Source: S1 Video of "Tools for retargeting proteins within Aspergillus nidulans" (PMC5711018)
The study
The authors adapt the GFP Binding Protein (GBP), a llama single-chain antibody that binds GFP, for the filamentous fungus Aspergillus nidulans. GBP is fused to an anchor protein, and they test whether GFP-tagged proteins are drawn to the anchor's location.

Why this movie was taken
It tests the anchor SPA10-GBP on Nup49-GFP, a nuclear pore complex protein that normally lies at the nuclear envelope. SPA10 is a protein of septa, the cross-walls that divide the multinucleate cells. Both proteins are tagged at their endogenous genes. Live cells, spinning disk confocal. Top panel: fluorescence in greyscale, taken to be Nup49-GFP (the panels are not labelled). Bottom panel: the same cell in DIC. The black arrow marks the site to watch. Any mRFP on the anchor is not shown. Imaging began just after completion of mitosis; 23 frames, 2 min apart, about 44 min in all, played at 2 frames per second. No clock or scale bar is printed.

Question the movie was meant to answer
Where is Nup49-GFP in cells carrying SPA10-GBP, and does its distribution change over time, at the arrowed site or elsewhere?

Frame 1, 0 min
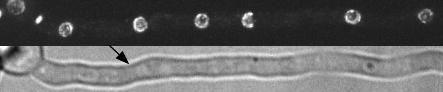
This is a young *Aspergillus nidulans* hypha growing out from its spore, with several nuclei sharing one cytoplasm. Nup49 is a nuclear pore component, so Nup49-GFP normally outlines each nucleus. In this fungus, mitosis disassembles the pores partially: Nup49 disperses, then returns to the envelopes as the nuclei exit (PMC4492595). Mitosis also licenses septation, in which an actomyosin ring guides a cross-wall inward, leaving a small central pore. SPA10-GBP should make septa bind GFP, so the experiment asks whether a septum can capture a nucleoporin that belongs at the nuclear envelope.

The cell appears to be in early G1. Nup49-GFP is back on the nuclei, forming rims around six in the part of the hypha in view and one in the spore, with little cytoplasmic signal. The rims are patchy, and one nucleus has only a crescent, perhaps because pores are unevenly distributed or part of its envelope lies out of focus.

A compact, very bright bar of Nup49-GFP sits at the neck between spore and hypha. It lies midway along a faint dark boundary crossing the neck in DIC, so it is probably an older septum already loaded through SPA10-GBP, although that boundary could also be the spore's own outline. A second bright body on the far side of the spore is cut off by the field and cannot be identified. At the arrowed site DIC shows no septum. The second nucleus lies right against the site, so its bright rim could hide a faint local GFP signal.

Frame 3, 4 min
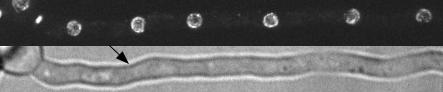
The daughter nuclei are spacing themselves out along the hypha after mitosis, while Nup49-GFP stays on their envelopes. The fourth nucleus from the spore barely shifts in the first 2 min, then moves quickly away from the spore. The third drifts slightly toward the spore, so the uneven gaps on either side of the fourth become nearly equal. In *A. nidulans*, nuclear movement depends on microtubules (PMC4492595) and nuclear distribution on dynein (PMC6065395), and they probably drive this movement too, giving each stretch of cytoplasm its own nucleus. Passive streaming is less likely because neighbouring nuclei move differently.

The crescent-shaped nucleus shows a full Nup49 rim by 2 min. Its abruptly cut edge now looks more like an imaging effect than the uneven pores I suggested earlier.

The second nucleus still sits against the arrowed site, where DIC shows no cross-wall. Its rim covers that plane, so faint capture of Nup49-GFP there can be neither seen nor excluded yet. The bar at the spore neck stays bright.

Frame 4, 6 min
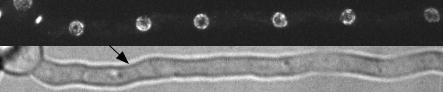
The nuclei are still being moved individually along the hypha. The second, third, fourth and sixth from the spore shift away from it, the first barely moves, and the fifth moves back toward the spore. The spore-neck bar stays put, which rules out stage drift. Opposite movements within one cytoplasm strengthen the case for separate pulling forces on each nucleus, probably from microtubules and dynein, although a shared tipward flow could add to the common direction.

The fourth and fifth nuclei approach each other, narrowing their gap by about a sixth, while the gap between fifth and sixth widens by a similar amount. The spacing is therefore still being adjusted, although the gaps on either side of the fourth remain similar.

Nup49-GFP moves with the envelopes. The fourth nucleus has an indented, uneven rim, perhaps from clustered pores or an envelope fold, though rotation or focus could also explain it.

The second nucleus has now moved just tipward of the arrowed site and uncovers it. The exposed plane shows only cytoplasmic background and no clear cross-wall, while the neck bar remains bright, so no capture is visible there.

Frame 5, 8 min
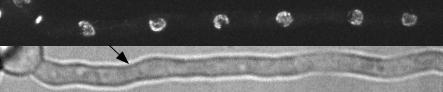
The hypha is still redistributing its nuclei, and their spacing is becoming more even. The first five from the spore all move away from it, the third fastest, while the sixth reverses and travels back toward the spore, closing the wide gap ahead of the fifth. A single bulk flow could not carry neighbours in opposite directions, so motors probably pull on individual nuclei, with the pull able to switch direction.

Nup49-GFP stays with the nuclei, but their outlines change: the first is elongated, the second is cupped and the third is a notched C. Pulling may deform the envelopes, or they may have rotated to show a pore-poor region, perhaps beside the nucleolus. Movement during image capture could also produce such gaps, so I would not infer that Nup49 has left these nuclei.

The spore-neck bar remains bright. DIC shows no cross-wall at the arrowed site, and any GFP there is too faint to separate from background, so capture cannot yet be claimed.

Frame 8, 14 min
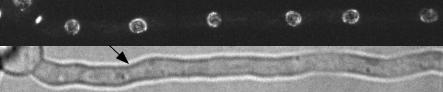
The nuclei are shuttling back and forth in the interphase hypha rather than settling into fixed positions. The first nucleus from the spore moves toward it, away, then back again, and the third and fourth also reverse. The second barely shifts until 12 min, then travels more than one hyphal width toward the spore within 2 min, stopping across the arrowed site. The sixth keeps moving away from the spore. Opposing microtubule-based pulls probably drive these switches. Despite this traffic the spacing stays about as even as at 8 min, with the longest gap roughly 1.4 times the shortest. Even spacing therefore seems to be maintained while individual nuclei keep moving, not by parking them.

Nup49-GFP returns to nearly complete rims on the first and second nuclei, so their earlier notches reflected shape, rotation or movement rather than lasting loss of pores. The third is notched again, consistent with this.

The spore-neck bar stays bright. Small mobile granules pass the arrowed site, but DIC shows no cross-wall. While the site is free of nuclei, at 10 and 12 min, it holds only cytoplasmic background; at 14 min the second nucleus covers it, so a faint accumulation could not be judged.

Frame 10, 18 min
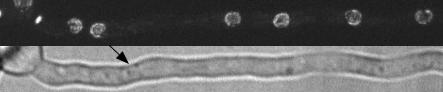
The second nucleus from the spore is carried through the arrowed site, so no closed cross-wall can be there yet. It lay across the site at 14 min, stretched along the hypha with its rear edge at the site by 16 min, and by 18 min was round again beside the first nucleus. It covered about two and a half hyphal widths in 4 min while the first barely moved. The stretching fits a pull on its leading end, probably by dynein on microtubules, against cytoplasmic drag.

At 16 min Nup49-GFP is brightest at the nucleus's trailing end. Pores may have bunched there, or the envelope may have folded; a brief hold by SPA10-GBP is conceivable, but no GFP stays behind.

The third nucleus moves away from the spore as the fourth moves toward it, and the fifth reverses. A long nucleus-free stretch now lies tipward of the arrow, so the even spacing has broken down. The spore-neck bar is unchanged, and the arrowed site, now uncovered, still shows no cross-wall or captured Nup49.

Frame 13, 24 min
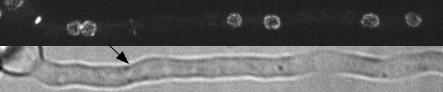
SPA10-GBP has probably begun capturing Nup49-GFP at the arrowed site, where a new septum seems to be starting. A faint focus stands out from other cytoplasmic specks there at 22 min, and by 24 min weak signals lie near both sides of the hypha, in a line across it. That is how a cortical ring looks edge-on, and it suggests that SPA10-GBP assembles before the cross-wall is built. In *A. fumigatus*, Spa10-RFP appears only once a cross-wall is visible (PMC5345055), so recruitment here looks earlier, unless DIC misses the first wall. DIC still shows no clear cross-wall, and the signal is weak enough that it must persist to be convincing.

No nucleus is at the site, so the captured Nup49 probably comes from a sparse soluble pool, either newly made or exchanged from pores. The nuclei keep their Nup49 rims, but the rims have dimmed by more than a third since 0 min. That loss was already under way before the focus appeared, so bleaching is the likelier cause, and rim brightness cannot measure diversion.

The first two nuclei meet by 20 min, then shift together toward the spore and back, as if pulled by shared forces. Their bright contact is probably just overlapping rims. The fifth and sixth converge, so shuttling continues while the site matures.

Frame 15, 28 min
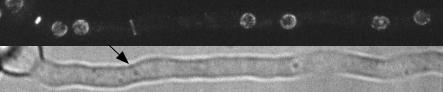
SPA10-GBP is now almost certainly capturing Nup49-GFP at a forming septum. The two weak signals at the arrowed site persist and sharpen near the hyphal edges at 26 min, then join into a thin line spanning most of the width by 28 min. Two edge spots fit an optical slice through a cortical ring. The joining could mean that the septum is growing inward, that the ring is filling with GFP, or that more of it is in focus. Because the line has not shortened, I cannot claim ring constriction, and DIC still shows no clear cross-wall.

The site remains far dimmer than the spore-neck bar. The nuclei keep their Nup49 rims, and their slow dimming does not speed up as the site gains signal, as expected if a small soluble pool is feeding it.

The first two nuclei separate and travel toward the spore, losing their bright contact, which supports overlap. The other four move tipward. A granule beside the fourth moves with it, but it has ridden at the edge of that nucleus in both directions since early in the movie. It is probably attached, so it does not reveal cytoplasmic flow; the common tipward shift could be flow or shared pulling.

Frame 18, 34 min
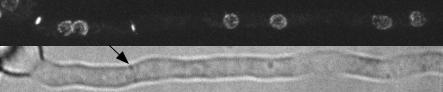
The new septum is now closing, and its Nup49-GFP is carried inward with it. The line at the arrowed site shortens at each step, to about a third of its 28 min length by 34 min, as it brightens into a compact spot. This supplies the constriction I could not claim earlier and fits SPA10-GBP riding a contracting ring. DIC first shows a thin dark line across the hypha at 30 min, so wall is probably being laid down behind the ring.

The peak brightness rises nearly threefold but the total GFP at the site by only about half, so most of the brightening is the same GFP packed into a smaller ring, with continued capture adding the rest. The site now resembles the spore-neck bar, supporting that bar as an older septum.

The nuclei keep their Nup49 rims. The first two touch again, then shift together toward the spore; the third lurches tipward by 32 min and back much farther by 34 min. None crosses the septum, leaving two nuclei in the spore-side segment. A central pore may stay open, but it is not resolved.

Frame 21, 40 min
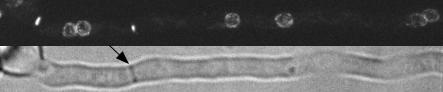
The ring has finished most of its constriction, and the septum is now consolidating. Nup49-GFP at the arrowed site hardly shrinks any further, staying a compact, bright spot midway across the hypha with a nearly constant total signal. The dark line across the hypha sharpens in DIC, especially at its edges by 38 to 40 min, as expected if wall material is thickening behind a nearly closed ring. SPA10-GBP probably now holds Nup49 around the central pore, though neither the pore nor its openness is resolved. The spot persists after constriction stops, so the site retains Nup49 stably, although individual molecules could still exchange.

The nuclei keep their Nup49 rims and continue shuttling. The first two stay paired on the spore side, shifting toward the spore and then back. The third and fourth jump tipward, then retreat, while the fifth stretches and catches the sixth. Opposite movements within the tip-side segment still favour local motor pulling over a single flow. Rim signal is now about half its starting level, but it has fallen gradually since the first frames and no faster during septal capture. Bleaching is therefore the likelier cause, though some depletion cannot be excluded.

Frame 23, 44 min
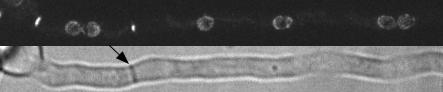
The new septum has reached a stable state, and SPA10-GBP apparently keeps its captured Nup49-GFP at the septal centre. The spot at the arrowed site stays compact and bright while the cross-wall persists in DIC, so visible closure has finished, though an open pore remains unresolved.

The nuclei keep moving while retaining their Nup49 rims. All four tip-side nuclei shift toward the spore by 42 min, so shared flow may contribute, but then the third continues while the other three reverse, again implying local forces. On the spore side, the second nucleus moves toward the septum and separates from the first, leaving a small pointed Nup49 projection, perhaps envelope stretched by adhesion or pulling.

Overall, the septum gains Nup49 while every nucleus keeps its rim. The rims have lost about half their signal, but the new septum holds only about 3% of what the six hyphal nuclei showed at the start, far too little to explain that loss, which probably reflects bleaching. Pore-bound Nup49 is therefore probably held firmly, and only a free or slowly exchanging pool is captured. Proving that this requires GBP needs a control with untagged SPA10.

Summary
This multinucleate hypha builds a septum during interphase, and SPA10-GBP apparently loads it with a nucleoporin. At 0 min, Nup49-GFP has already returned to the nuclear envelopes after mitosis, and a bright bar, probably an older septum, marks the spore neck. The nuclei then shuttle independently, often in opposite directions, probably pulled by dynein on microtubules, yet stay fairly evenly spaced from 8 to 14 min. Between 14 and 18 min the second nucleus passes through the arrowed site, so no closed cross-wall exists there.

A faint Nup49-GFP focus appears at 22 min. It becomes signals near both hyphal edges by 24 min and a line across the hypha by 28 min, as expected of a cortical ring seen edge-on. The line shortens to about a third, a bright central spot, from 28 to 34 min, while DIC first shows the cross-wall at 30 min. This fits SPA10-GBP riding inward with the contracting ring as wall forms behind it. From 36 to 44 min the spot stays compact and the cross-wall sharpens, with two nuclei left on its spore side. All the nuclei keep Nup49 rims, though these gradually lose about half their signal.

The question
Nup49-GFP occupies two places: nuclear envelopes throughout, and septa. Its distribution does change. The second nucleus covers the arrowed site at 0 to 4 and 14 min; when exposed, the site has no distinct signal through 18 min. It gains one from 22 to 28 min, concentrates it centrally by 34 min and holds it to 44 min. The spore-neck bar is bright throughout.

The movie clearly answers where and when Nup49-GFP appears at the new septum, best seen by comparing 18, 28, 34 and 44 min. It only partly answers how. Dependence on GBP is inferred, because no untagged-SPA10 control or anchor signal is shown. The source pool is also unseen. Rim dimming begins before capture and does not speed up with it, and the new septum holds only about 3% of the starting signal of the six hyphal nuclei. Bleaching probably dominates, but modest depletion cannot be excluded.

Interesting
1. A nucleus crosses the future septum site only about 4 min before Nup49-GFP appears there. Nuclear number per compartment may therefore depend on late movements rather than on positions after mitosis. The crossing is certain, its importance is not. Tracking nuclei through many septations, with and without dynein, would test this.

2. Captured Nup49 arrives before DIC shows a wall and stays at the septal centre instead of lining the cross-wall. In *A. fumigatus*, Spa10-RFP appears after the wall is visible and is less focused around the pore than the tether Lah (PMC5345055). SPA10-GBP may remain around the central pore here; I am fairly confident of the location but not of a pore. Imaging SPA10-mRFP with a plasma membrane marker, plus photobleaching the spot, would show whether it is a ring and whether it exchanges. Bleaching one nucleus or the cytoplasm beforehand could identify the source.

3. Nuclei repeatedly pair, on both sides of the septum by 44 min, and when one pair separates a pointed Nup49 projection remains. They may share microtubule pulls or adhere briefly; this is tentative, since chance contact is possible. Imaging microtubules and spindle pole bodies, and depolymerizing microtubules, would distinguish these.

